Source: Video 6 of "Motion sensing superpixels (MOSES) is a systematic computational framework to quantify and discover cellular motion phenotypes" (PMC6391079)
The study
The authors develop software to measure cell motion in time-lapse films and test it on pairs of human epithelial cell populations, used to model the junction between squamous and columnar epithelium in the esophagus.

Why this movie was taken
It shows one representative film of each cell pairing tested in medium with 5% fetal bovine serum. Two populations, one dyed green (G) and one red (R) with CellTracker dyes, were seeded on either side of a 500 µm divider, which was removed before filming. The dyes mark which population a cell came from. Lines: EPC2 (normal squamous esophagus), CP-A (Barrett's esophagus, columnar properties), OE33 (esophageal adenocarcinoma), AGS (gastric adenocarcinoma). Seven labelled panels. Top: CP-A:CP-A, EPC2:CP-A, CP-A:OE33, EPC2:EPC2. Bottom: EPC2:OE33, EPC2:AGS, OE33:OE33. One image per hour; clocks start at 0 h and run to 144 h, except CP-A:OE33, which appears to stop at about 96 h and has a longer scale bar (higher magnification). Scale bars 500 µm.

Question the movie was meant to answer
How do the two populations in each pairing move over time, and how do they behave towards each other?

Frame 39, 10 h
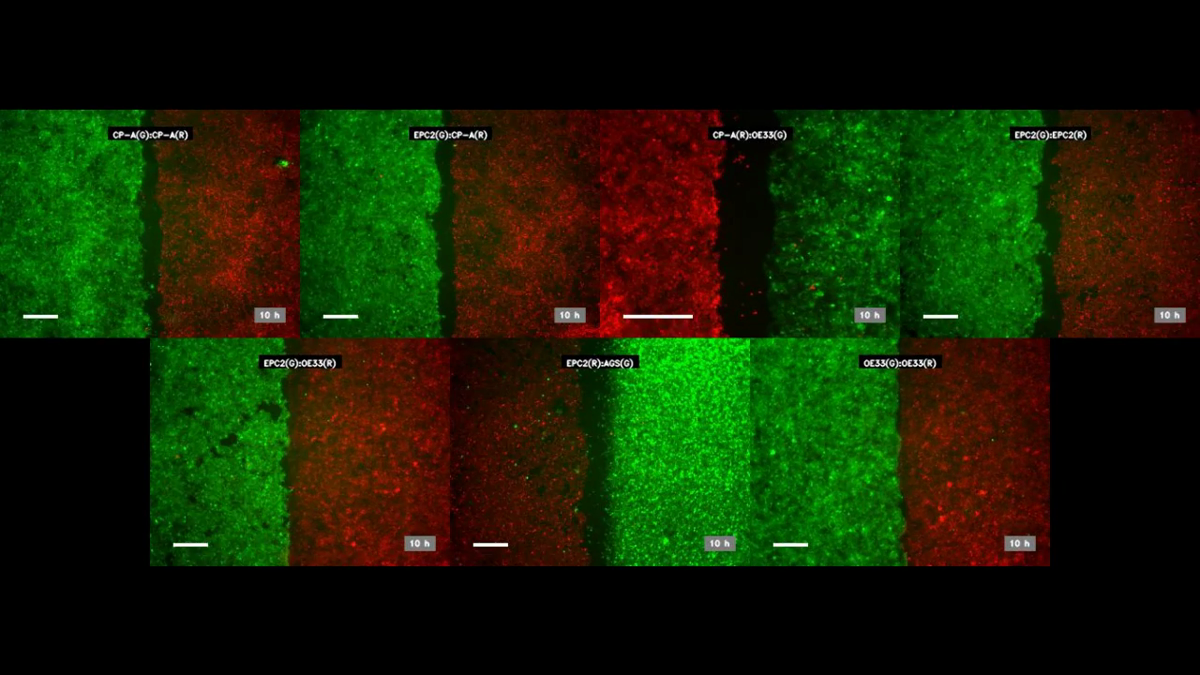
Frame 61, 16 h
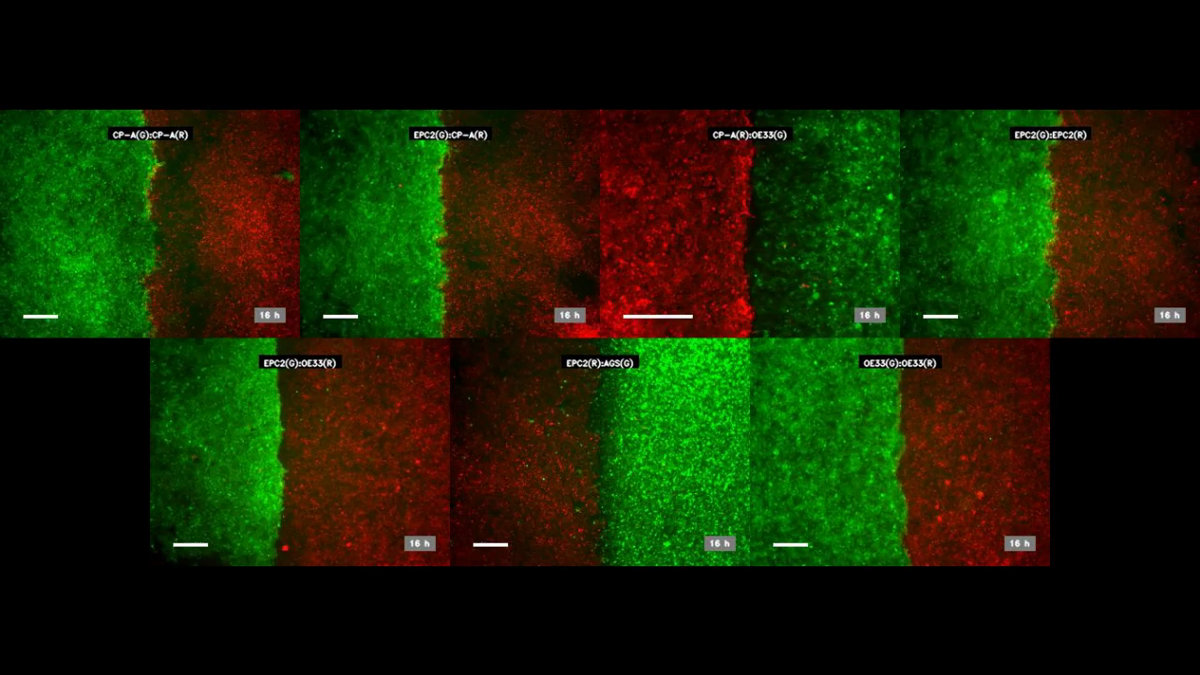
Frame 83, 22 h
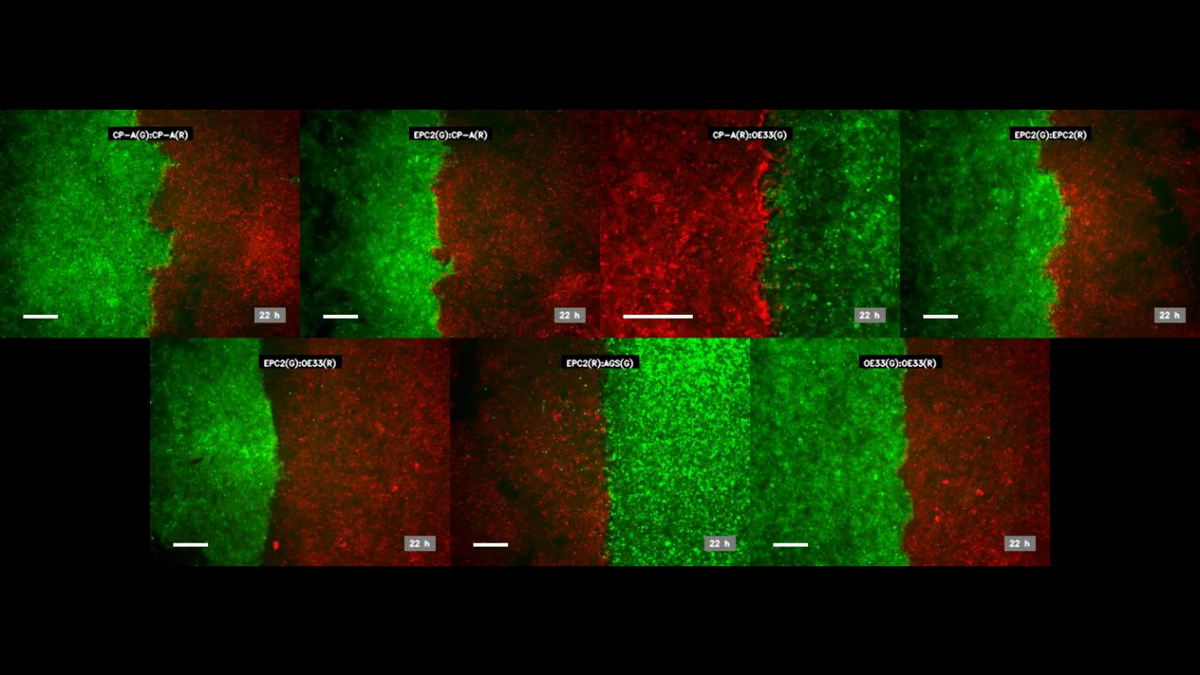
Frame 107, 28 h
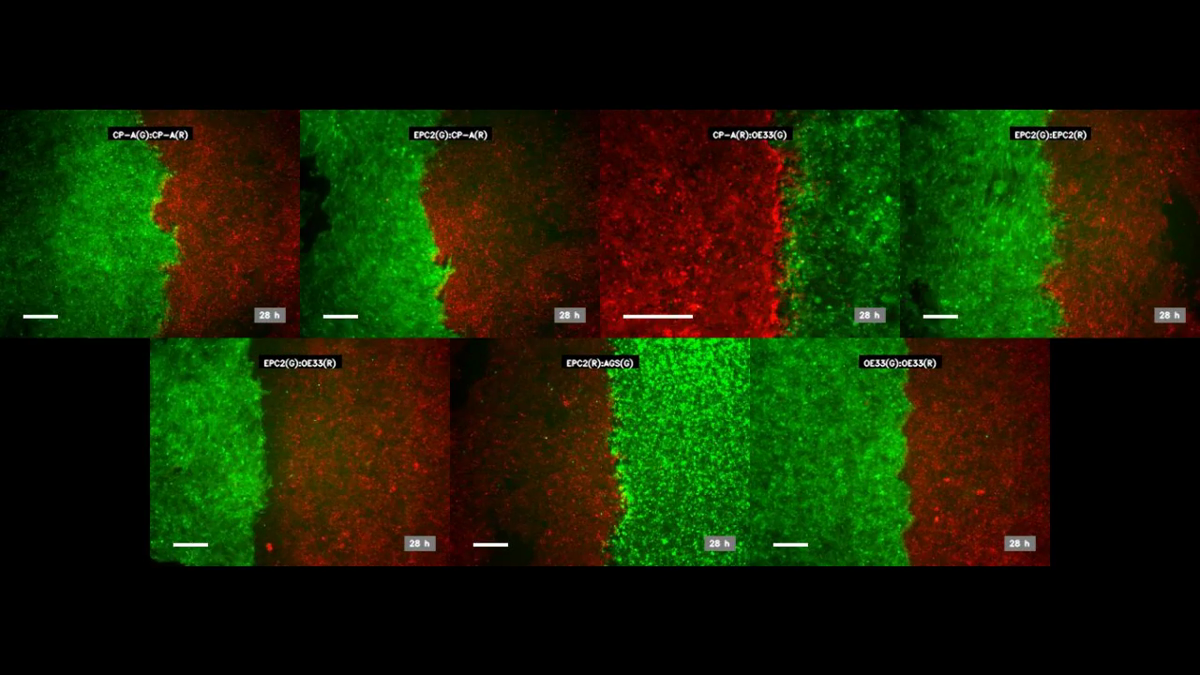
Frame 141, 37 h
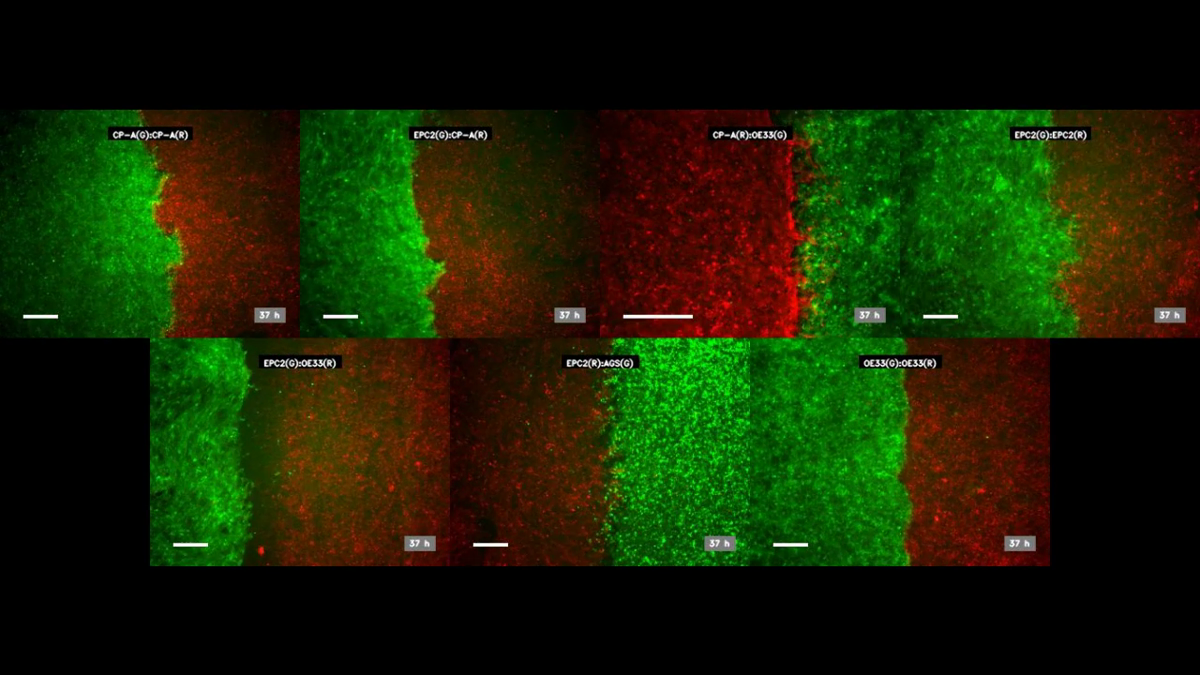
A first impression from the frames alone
EPC2 flow reverses at a similar time against three different partners. Seen: EPC2 interiors stream toward the border until about 20 h, opening cell-free areas at the outer side. By 28 h EPC2 runs outward in all three pairings and the outer areas refill by about 37 h. Inference: similar timing against an aggressive, a benign and a loosely packed partner suggests that part of the reversal is intrinsic to EPC2, such as an elastic overshoot and recoil or an invasion of space opened behind. The retreat usually credited to the partner may therefore start as a partner-independent rebound that the partner later prevents from recovering. A shared culture event is an alternative.

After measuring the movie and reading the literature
EPC2 sheets surge inward, then reverse
Squamous EPC2 sheets surge toward the gap and then turn back against all three foreign partners in this film, but the timing and the direction in which the turn spreads vary too much to show that EPC2 has its own rebound clock.

The decisive test, EPC2 facing a bare gap, does not exist in the movies opened, so whether EPC2 rebounds without contact cannot be told.

What is seen is solid but narrower than claimed. Optical flow, checked on imposed shifts, shows EPC2 surging toward the gap at about 40 um/h and then reversing in 3 of 3 foreign pairings, with sheet means of 17.6 h (OE33), 21.4 h (CP-A) and 23.5 h (AGS). By 28 h, 96-99% of EPC2 blocks move outward, while the partner side barely moves. The outer cell-free areas open and refill by 37 h in only 1 of 3 pairings (CP-A); AGS refills late and OE33 hardly opens.

The similar timing does not carry the inference. The homotypic left sheet turns at 28.7 h, Video 2 OE33 at about 15-18 h and Video 4 EPC2:EPC2 at about 31-39 h. The 2x panels also probably come from one experiment, and that alone could align them.

Resolved in space, the turn usually travels. Of 8 EPC2 sheets with a large reversal, 4 turn first at the border, 2 at the outer side (AGS here and OE33 in Video 2), and 2 are unresolved. OE33 appears in both groups, so the partner does not dictate direction. Contact time does not order the turns either: EPC2:EPC2 closes at 12-13 h and its left sheet turns at 21-31 h, while AGS closes at 16-22 h and turns at 20-27 h. The AGS sheet touches in some bands at 16 h, so it does not show a turn before contact.

Part of the idea stays open. Four of the 8 sheets, from 2 homotypic wells, reverse with no foreign partner, so a foreign partner is not necessary. CP-A sheets reverse too, so this is not peculiar to EPC2.

Serum is a possible cause of the surge: the medium changes at time 0, 0% panels lack it, and serum-woken keratinocytes flow similarly. But 2 of 3 left EPC2 sheets in Video 2 and 5 of 5 in Video 7 do not surge strongly in serum medium. Elastic recoil, active return and density were not tested.

The source plots the EPC2:OE33 reversal (Fig 3A, Fig 1-supp 3B) but does not discuss it in the passages read. What remains new is a comparison of where the turn begins, in few wells, with AGS seen once and only 2 AGS films in the whole dataset.

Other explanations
1. EPC2-intrinsic rebound or timer (about 10%). For: three sheet means within 6 h; homotypic wells reverse. Against: about 12-39 h over 8 sheets; CP-A sheets also reverse (sheet means 29.9 and 44.2 h), so not EPC2-specific.
2. Partner push or contact wave alone (about 20%). For: border-first in OE33, CP-A and both EPC2:EPC2 sheets of the main film; Video 7 EPC2 retreats with the CP-A front without a surge. Against: outer-first in AGS and Video 2 OE33; contact does not order the turn times.
3. Serum-triggered surge that ends by itself (about 15%). For: cells enter 5% serum at time 0; EPC2 and CP-A, kept in KSFM, stream in the main film while OE33 and AGS hardly do; 3 of 3 measured 0% EPC2 sheets in Video 2 lack it. Against: 2 of 3 left EPC2 sheets in Video 2 at 5% serum and 5 of 5 in Video 7 do not surge strongly. Serum is therefore not sufficient. Also the change from KSFM alters more than serum.
4. Shared event or batch. The supplement lists one 2x experiment (Exp 4) with EPC2:EPC2, EPC2:CP-A, EPC2:OE33 and EPC2:AGS, so the 2x panels probably share a batch, which alone could give similar times. A single synchronous jump is disfavoured by the spread of hours.
5. Invasion of space behind: fits CP-A and AGS; OE33 reverses earliest with at most 2% open area in view. Space beyond the field is unseen.
6. Drift or repeated frames (under 2%): excluded.

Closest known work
Nearest opened: PMC9371707, serum-woken HaCaT sheets flow from edges to centre, starting 5-8 h after serum, at 25-35 um/h on glass, thinning their edges. Same: onset, speed and thinning of the surge. Differs: 48-h serum depletion, no gap or partner, and no return flow in the parts read. 
PMC6131553 (opened in part): serum restimulation gives millimetre-scale migration of confluent keratinocytes; no reversal in the passages read. 
PMC6391079 (source, opened): plots the reversal for EPC2:OE33 and cites deformation waves after gap closure (Rodriguez-Franco 2017, not opened). 
PMC5990758 and PMC9276766: abstracts only, backward velocity waves and density-linked tissue collision. 
Left as new: only the comparison of where the turn starts across EPC2 pairings, in few wells.

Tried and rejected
Rejected: drift and repeated frames; EPC2-only behaviour (CP-A reverses); a fixed reversal time; Video 1 as replicate. Withdrawn after the check: AGS turning before any contact, contact times ordering the turns, and serum as the leading cause (Videos 2 and 7). Uninformative: spread in Video 4 (left +3.4 h/mm, -0.5 to 8.4; right -6.3, -12.9 to 4.7), right CP-A sheets and the Video 2 EPC2:EPC2 right sheet (intervals include zero); CP-A:OE33 turned nearly all at once at 43-44 h (+0.5, interval includes zero). Automatic gap closure failed in 3 of 7 OE33 bands.

